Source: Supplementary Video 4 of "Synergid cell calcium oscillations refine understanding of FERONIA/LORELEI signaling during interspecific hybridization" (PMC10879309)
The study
Synergid cells flank the egg in the ovule and receive the arriving pollen tube. The authors film them in dissected Arabidopsis thaliana pistils to compare pollen from the same species, other species or a mutant, on wild-type or signalling-mutant females (lre, fer).

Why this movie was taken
It is the cross named in the printed label, wild-type A. thaliana (female) x wild-type A. lyrata (pollen). The female carries pMYB98:YC3.60, a FRET calcium sensor expressed in the synergids; its YFP/CFP ratio rises with calcium. The A. lyrata pollen has no fluorescent reporter, so its tube is unlabelled. Single view, apparently a composite of fluorescence and transmitted light; the paper does not say which display colour is which channel, and raw brightness is not the ratio. Confocal, 20x with 3.5x digital zoom, one image every 10 s; 361 frames would be about 1 h. Imaging was set to start before tube contact. No clock or scale bar.

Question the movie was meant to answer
How, if at all, does synergid calcium change when a pollen tube of another species arrives, and what is the outcome of the encounter?

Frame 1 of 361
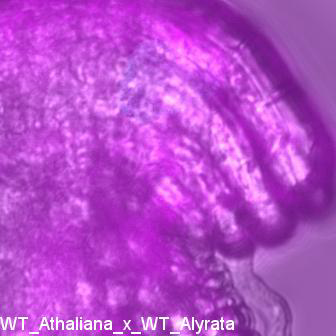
The scene is the micropylar end of an *A. thaliana* ovule. Long integument cells converge in elongated files with rounded ends, probably bordering the micropyle, the opening through which a pollen tube enters. Deeper inside, a faint, mottled patch with a different spectral balance probably marks the two synergids carrying YC3.60; it lies where they should, at the inner end of those files, but I cannot separate the two cells.

Synergids secrete LURE peptides that attract pollen tubes. In same-species crosses, the FERONIA receptor kinase and its partner LORELEI act at their filiform apparatus to perceive the tube. Synergid calcium then oscillates, the tube bursts to release two sperm, and the receptive synergid degenerates. In *fer* and *lre* females, tubes often overgrow without bursting, and tubes from other species can do the same. This cross asks whether *A. lyrata* tubes evoke the calcium response and are made to burst.

For now the synergid region looks intact, with no obvious sign of collapse. A pale, thin-walled tubular structure beside the integument tips may be the unlabelled pollen tube, though funicular tissue could look similar, and contact with the synergids is not visible. This single composite gives no ratio, so resting calcium cannot be judged.

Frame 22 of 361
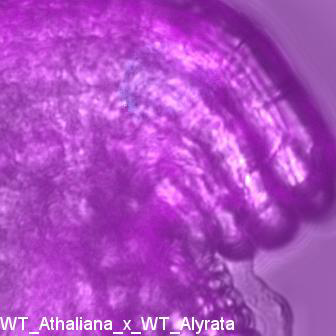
The synergids appear to stay in their resting state through these three and a half minutes. The faint YC3.60 patch remains in place at the inner end of the integument files, its interior drifting slightly weaker without any pulse or collapse, so nothing suggests that tube reception has begun. A tiny spot at the patch's lower inner corner flickers on and off in the same place, strongest at frames 9, 11 and 14. A calcium rise across a synergid should shift much of the cell, and the rest of the patch does not follow. Its return to one spot argues against a wandering organelle; an unstable reading where reporter is dim, or a very local calcium flicker, is more likely.

The pale tubular structure keeps its outline while its contents rearrange from frame to frame more than the neighbouring cells do. Moving cytoplasm in a living pollen tube would do this, and the wall would stay still because pollen tubes grow only at the tip. No advancing tip is visible among the integument cells.

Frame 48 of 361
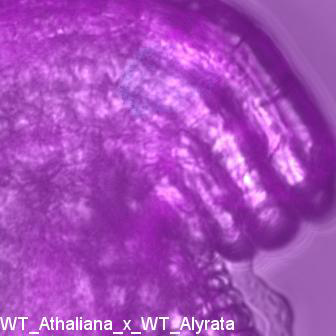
The synergids probably give their first calcium elevation at 7.5 minutes, after a quiet start. At frame 46 the YC3.60 signal rises within ten seconds across the whole oval, saturating the margin beside the integument files, while the interior also strengthens well beyond its earlier fluctuations. Ten seconds later only the lower inner corner stays strong, and by 7.8 minutes the oval is faint again. The surrounding tissue does not move or change with it, so a refocus does not explain the rise.

In same-species crosses, synergid calcium begins to oscillate when the pollen tube tip makes contact (PMC4160995), so this pulse may mark the arrival of the *A. lyrata* tube. That remains a guess, because no tip is visible and one pulse makes no rhythm. The signal stays within its oval, so neither synergid appears to have ruptured.

Inside the pale tubular structure, fine texture keeps rearranging while the outline holds, as moving cytoplasm in a living pollen tube would.

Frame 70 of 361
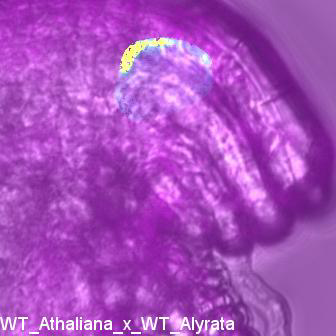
The synergids have probably entered a run of repeated calcium elevations, the response expected when they sense a tube. After the pulse at 7.5 minutes, YC3.60 rises again at 8.3 to 8.7, 9.2, 9.5 and 10.3 minutes, each rise lasting about 10 to 30 seconds, and from 10.8 minutes it stays raised with small fluctuations. The saturated part of the margin moves between rises, most often at the lower inner corner and lower edge but along the upper inner edge at 8.7 and 11.5 minutes.

The interior of the oval rises and falls with the margin, which fits calcium changing through the synergid cytoplasm better than a disturbance confined to the edge. Small tissue shifts occur at 8.2 and about 11.4 minutes, but most rises come with no shift, so refocusing alone is unlikely. Saturated brightness is not a ratio and cannot give amplitude, and I cannot assign rises to either synergid.

The signal's return within the same boundary argues against rupture. No *A. lyrata* tip is visible, so contact is inferred.

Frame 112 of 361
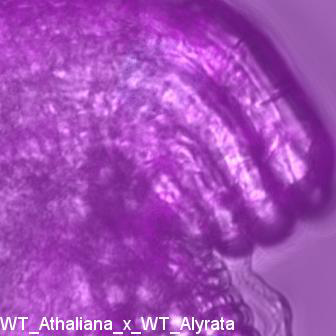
The synergids are in the middle of a rhythmic run of probable calcium elevations. YC3.60 peaks at about 11.7, 12.5, 13.3, 14, 15, 16, 17 and 18.2 minutes, or roughly once a minute, and each peak lasts only about 20 seconds. Between peaks the oval falls back to a faint state, as it does at 18.5 minutes, so that faintness is a gap between pulses and not an end to the activity.

Interior and margin rise together, and the two halves of the interior peak in the same frame, so there is no sign of two synergids firing in alternation at this ten-second sampling. The saturated margin does change place, from the upper inner edge to the lower inner corner within one pulse at 18 to 18.2 minutes. This could be local calcium or an exaggerated reading where reporter is dim at the edge. The neighbouring tissue does not pulse, and its brightness and focus do not follow the rhythm.

In this study's same-species film, synergid pulses also come about once a minute before the tube bursts. Here no spread of reporter beyond the oval suggests rupture, and no *A. lyrata* tip or burst is visible.

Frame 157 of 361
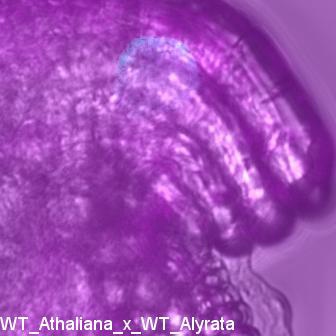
The synergids keep up their pulses at about one a minute, which fits sustained calcium oscillation. YC3.60 peaks at about 19.2, 19.8, 20.8, 21.5, 22.7, 23.5, 24.8 and 25.5 minutes, each for 20 seconds or so, and returns to a faint state between. The strongest, at 22.7 minutes, lights nearly the whole margin and raises the interior about threefold over its resting level.

This steadiness shows that the synergids remain alive and still hold reporter. The lower inner corner and the margin beside the integument files saturate most often, but the interior follows each pulse as a whole, so the changing bright sites are weak evidence for two cells out of step.

The integument files hold their position through these pulses. No *A. lyrata* tip, burst or synergid collapse is visible, so a tube as the trigger remains inferred.

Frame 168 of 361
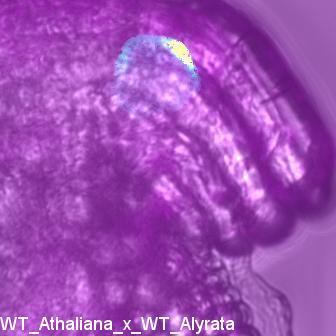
The synergids pulse twice more, at about 26.5 and 27.5 minutes, keeping their one-a-minute rhythm, while part of the margin begins to stay lit between pulses. At each pulse YC3.60 fills out the whole oval and the interior rises with it, nearly doubling before falling back within 10 to 20 seconds.

From about 26.8 minutes a patch on the margin beside the outer integument files no longer fades fully. It strengthens by 27.3 minutes and persists to 27.8 after the second pulse has subsided; a weaker one touches the inner margin at 27.2. This could be the start of a lasting local calcium rise. It could also be a distorted reading at an edge where reporter is dim, because the interior beneath the patch does not stay equally raised.

No *A. lyrata* tip, burst or synergid collapse is visible, so reception remains unproven.

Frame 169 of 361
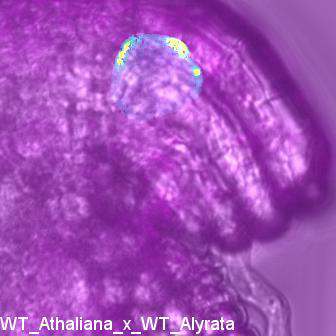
The synergids have probably not changed state in these ten seconds; a different plane of the ovule has come into view. The integument files, their cross-wall and the pale tubular structure all change position or detail in one step, too abruptly and together for growth. A refocus or slip of the ovule is likelier, though a pause in recording is possible.

YC3.60 now also lights the inner margin and a compact spot beside the integument files, while the earlier patch persists. Since the plane shifted at the same moment, these additions cannot be read as calcium rises, and brightness before and after this step should not be compared directly. The reporter still fills one bounded oval, so the synergids show no sign of rupture.

The new plane shows the tubular structure as narrower, smooth-walled and granular inside, leading to the integument tips. That modestly favours a pollen tube, but its tip and any synergid contact remain unseen.

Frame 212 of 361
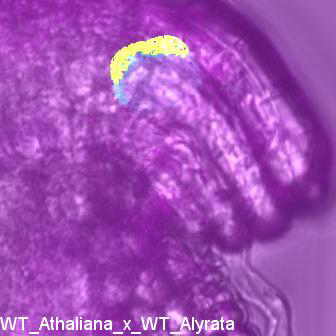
The synergids now combine their minute-scale pulses with a sustained one-sided response, which fits a prolonged calcium elevation with oscillation on top but does not prove it. Two separate YC3.60 patches extend toward each other after 28 minutes, join by about 30.5, and then thicken as a band along the margin away from the lower integument files. Over this time whole-oval pulses continue, at about 28.7, 29.5, 31.3, 32.7, 33.3 and 34.5 minutes. The largest, at 33.3 minutes, lights almost the entire margin and raises the interior about twofold; afterwards the band stays broader than before.

Between pulses the interior also sits somewhat higher than it did around 20 to 25 minutes, so the rise is not purely marginal. Part of that gain could come from the new plane entered at 28 minutes, although the integument files then hold position while the band keeps growing. Calcium held on one side is odd, and a misfit between the two reporter channels could also give a crescent.

No reporter spreads beyond the oval, and no *A. lyrata* tip or burst is visible, so a tube trigger remains inferred.

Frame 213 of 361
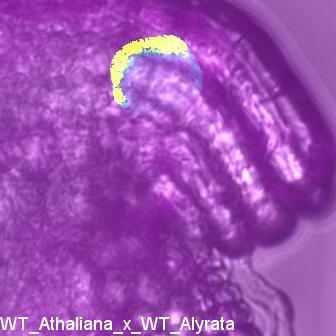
The synergids have probably not changed state in these ten seconds; the ovule has slipped or been refocused again. The integument files, their cross-wall and the tubular structure shift together in one step, far too abruptly for growth.

The saturated YC3.60 band lengthens down the inner margin in the same step, but the interior of the oval reads the same as before. The extra length therefore cannot be counted as a calcium rise. The band's outer boundary hardly moves, yet the tissue shift is only about one or two percent of the oval's width. That is too small to tell whether the boundary belongs to the cells or to the way the ratio was calculated, so a prolonged local calcium elevation and a distorted edge reading both remain possible.

The reporter is still confined to its oval, with no sign of collapse, and no *A. lyrata* tip or burst is visible.

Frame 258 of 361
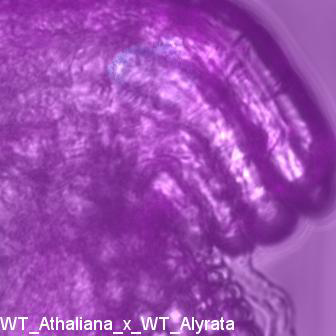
The synergids lose their strong one-sided YC3.60 response but do not fall silent. The band narrows from about 37 minutes, is two patches with a thin link by 40, and has left only a faint rim by 41.7. Whole-oval pulses still occur as it fades, at about 35.5, 36.3, 37.3, 37.8, 39.2, 40.8 and 42 minutes. The pulse at 39.2 briefly relights the band and the lower inner corner, while later ones are weaker.

The interior between pulses drops to less than half its level at 35 minutes. Calcium falling back would explain this, and so would reporter loss, bleaching or focus drift. The ovule returns at about 37.8 to 38 minutes to nearly the position it held before the jump at 35.3, and the decline continues well after that step, so the slip alone is not the cause.

In this study's same-species film, tube burst brings one sudden flood of signal beyond the old outline, and within about two minutes the outline shrinks and the reporter is largely lost. Nothing like that happens here: the fade is gradual and pulses survive it. No *A. lyrata* tip is visible.

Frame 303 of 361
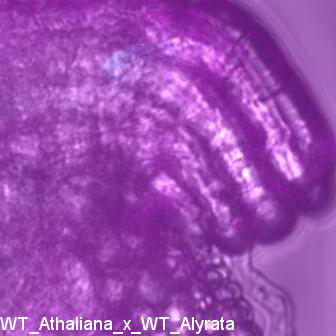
The synergids are still pulsing, but more weakly and from a lower level. YC3.60 is only a trace between pulses, yet the oval briefly refills at about 43.3, 44.2, 45.3, 46.5 and 48.7 minutes. In most of these the lower inner corner is strongest, and each lasts only 10 to 20 seconds. The spacing, about one to two minutes, is a little longer than earlier in the hour, so the oscillation is probably slowing or dropping below what this display can show. A faint patch at the upper inner corner persists between pulses to 50.3.

Because each pulse fills much of the old oval, wholesale reporter loss or degeneration of both synergids is unlikely; one could still have been damaged unseen. A small shift at 47.3 minutes does not coincide with the clearest pulses.

The tubular structure shows clear walls, and dark granules inside change place from frame to frame. The walls hold still meanwhile, so cytoplasm is probably streaming in a living tube. No *A. lyrata* tip, burst or synergid collapse is visible.

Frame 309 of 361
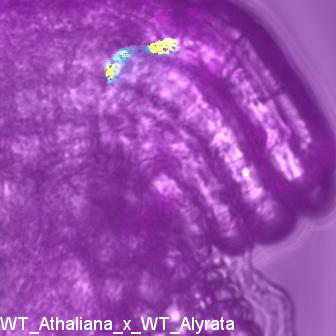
The synergids become more active again, with another whole-oval pulse and two regions along one margin that stay lit. YC3.60 flares beside the integument files at 50.5 minutes, then nearly the whole oval lights up at 50.7 and falls back ten seconds later. The first patch persists, while a second builds at the upper inner margin to about 51.2 minutes and then partly eases.

The integument files hold steady, so a large slip does not explain this. The interior rises sharply with the pulse at 50.7 minutes and drops again, as in the earlier pulses, and in this study's same-species film synergid pulses are equally brief. A renewed calcium elevation is therefore plausible. The two lasting patches are less certain: the interior stays low beneath them, so they could be local calcium in two regions or an exaggerated reading at a dim edge.

The pulse fills most of the old outline, which argues against wholesale reporter loss. No *A. lyrata* tip, burst or synergid collapse is visible.

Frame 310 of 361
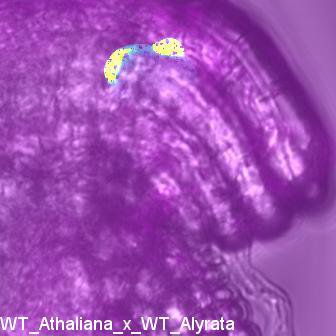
The synergids have probably not changed state in these ten seconds, because the ovule has slipped or been refocused once more. The integument files and their cross-wall change detail and position in one step, the outermost rounded ends blur, and the tubular structure changes detail with them, all too abruptly for growth.

YC3.60 strengthens in the same step. The patch at the inner margin fills into a continuous crescent, and the one beside the integument files enlarges slightly toward them. Both patches were already lit, so renewed calcium activity may be continuing, but this extra gain cannot be counted as a rise. Faint reporter also shows a little more clearly beneath the patch beside the files, so the new plane may simply cut through more synergid cytoplasm.

The signal stays bounded, with no spill to suggest rupture. The tubular structure's smooth walls still suit a pollen tube, but no *A. lyrata* tip, contact or burst is visible.

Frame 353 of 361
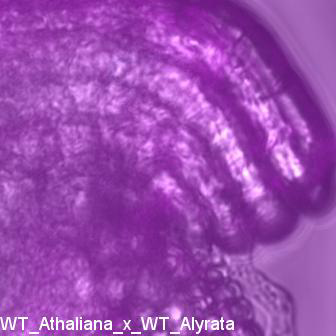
The synergids give one more strong pulse at 51.7 minutes and then fall nearly quiet. At that pulse YC3.60 lights the whole oval, and the two patches join into a band by 52.2. The band breaks and shrinks together by 52.7 minutes and is gone by 53.8, leaving a faint patch toward the inner end. No clear pulse follows for about six minutes, far longer than the usual gap, until a dim filling of the oval at 58.2 minutes that lasts ten to twenty seconds. Calcium activity coming to rest would fit, but reporter too dim for the display would look similar.

The integument files barely move through the main decline, so a large slip does not explain it. The dim filling at 58.2 minutes reaches toward the integument files as well as the inner end, so some reporter survives on that side too. This argues against complete degeneration of the synergid region.

Dark granules in the tubular structure keep changing place between steady walls, so cytoplasm is probably still streaming in a living tube. No *A. lyrata* tip, burst, spill or collapse is visible, so the encounter's outcome remains unresolved.

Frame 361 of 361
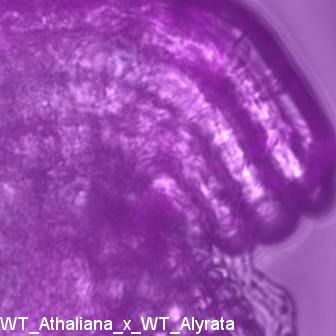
The synergids stay quiet to the end of the hour, with no further pulse. Only a small YC3.60 patch remains at the inner end of the old oval; it brightens at 58.8 minutes, nearly disappears by 59.2 and is back by 59.8. These weak swings look no larger than frame-to-frame noise and do not show calcium oscillation.

Inside the tubular structure, granules and long strands replace one another from one frame to the next while the walls hold still, which is best explained by cytoplasm streaming in a living tube. If this is the *A. lyrata* tube, it has not visibly emptied, although its tip is out of sight.

Across the hour, the synergids pulsed about once a minute from 7.5 minutes, then weakened and stopped. That pattern fits a calcium response to a foreign tube. No flood of signal followed by abrupt reporter loss, as in this study's same-species film at tube burst, is seen here. Successful reception is therefore not supported, but overgrowth cannot be seen either.

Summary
Synergids lure the pollen tube. In same-species crosses they sense it through FERONIA and LORELEI, and their calcium oscillates from tube contact until the tube bursts and the receptive synergid degenerates (PMC4160995). Here the synergids stayed quiet for 7.5 minutes, apart from a flickering spot at one corner. At frame 46 the YC3.60 signal rose across the whole oval, and it then pulsed about once a minute, each pulse lasting about 20 seconds. After a focus or position slip at 28 minutes, two patches joined into a one-sided band, with pulses continuing on top and the largest at 33.3 minutes. The band faded by 41.7 minutes, but weaker pulses went on to 48.7. A last strong bout ran from 50.5 to about 52.7 minutes. The synergids were then quiet to 60 minutes, apart from a dim filling of the oval at 58.2. Slips at 28, 35.3, 37.8, 47.3 and 51.5 minutes complicate the slower changes, not the pulses. A smooth-walled tube, probably pollen, stayed beside the integument tips with its contents moving all hour; no advancing tip, burst or synergid collapse was visible.

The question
The calcium part is answered fairly well. From frame 46 to 166 the oval pulsed 22 times with a median gap of about 60 seconds, the same as in this study's same-species film. The interior rose with the margin, while nearby tissue did not, so focus or lamp changes do not explain the rhythm. The films of *lre* and *fer* females with *A. lyrata* pollen show slow or irregular changes without this rhythm. Wild-type synergids therefore probably answer an *A. lyrata* tube with near-normal oscillations that need LORELEI and FERONIA. This rests on one film per cross, on a saturated display without amplitude, and on a contact that is not visible.

The outcome is only partly answered. In the same-species film, burst brings a sudden flood of signal beyond the outline, then shrinkage and reporter loss within about two minutes. No such event occurs in frames 1–361 here, and the tube's contents still move at the end. Failed reception by one hour is the likelier reading, and other work finds that *A. lyrata* tubes reach *A. thaliana* embryo sacs but often overgrow there (PMC4792959). Overgrowth itself is not visible.

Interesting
First, the pulses start abruptly at frame 46, and both halves of the interior peak in the same frame. The two synergids may be coupled, or one may dominate the view. I am fairly confident of the synchrony at ten-second sampling, but not of its cause. Faster imaging with separate traces for each synergid would test it.

Second, a band along one margin stays lit in frames 174–242, and the interior is modestly raised with it. It could be sustained local calcium, or low reporter at the edge inflating a ratio. My confidence in local calcium is low. Separate CFP and YFP traces and a calcium-insensitive control would tell.

Third, the pulses weaken after about frame 240 and nearly stop after 311, with no burst. The synergids may stop responding when the tube fails to burst, or bleaching and focus drift may hide later pulses. The weakening is clear, but its cause is uncertain. Fluorescent *A. lyrata* pollen tracked to its tip, with a synergid viability dye, would link the end of the pulses to the fate of the tube.

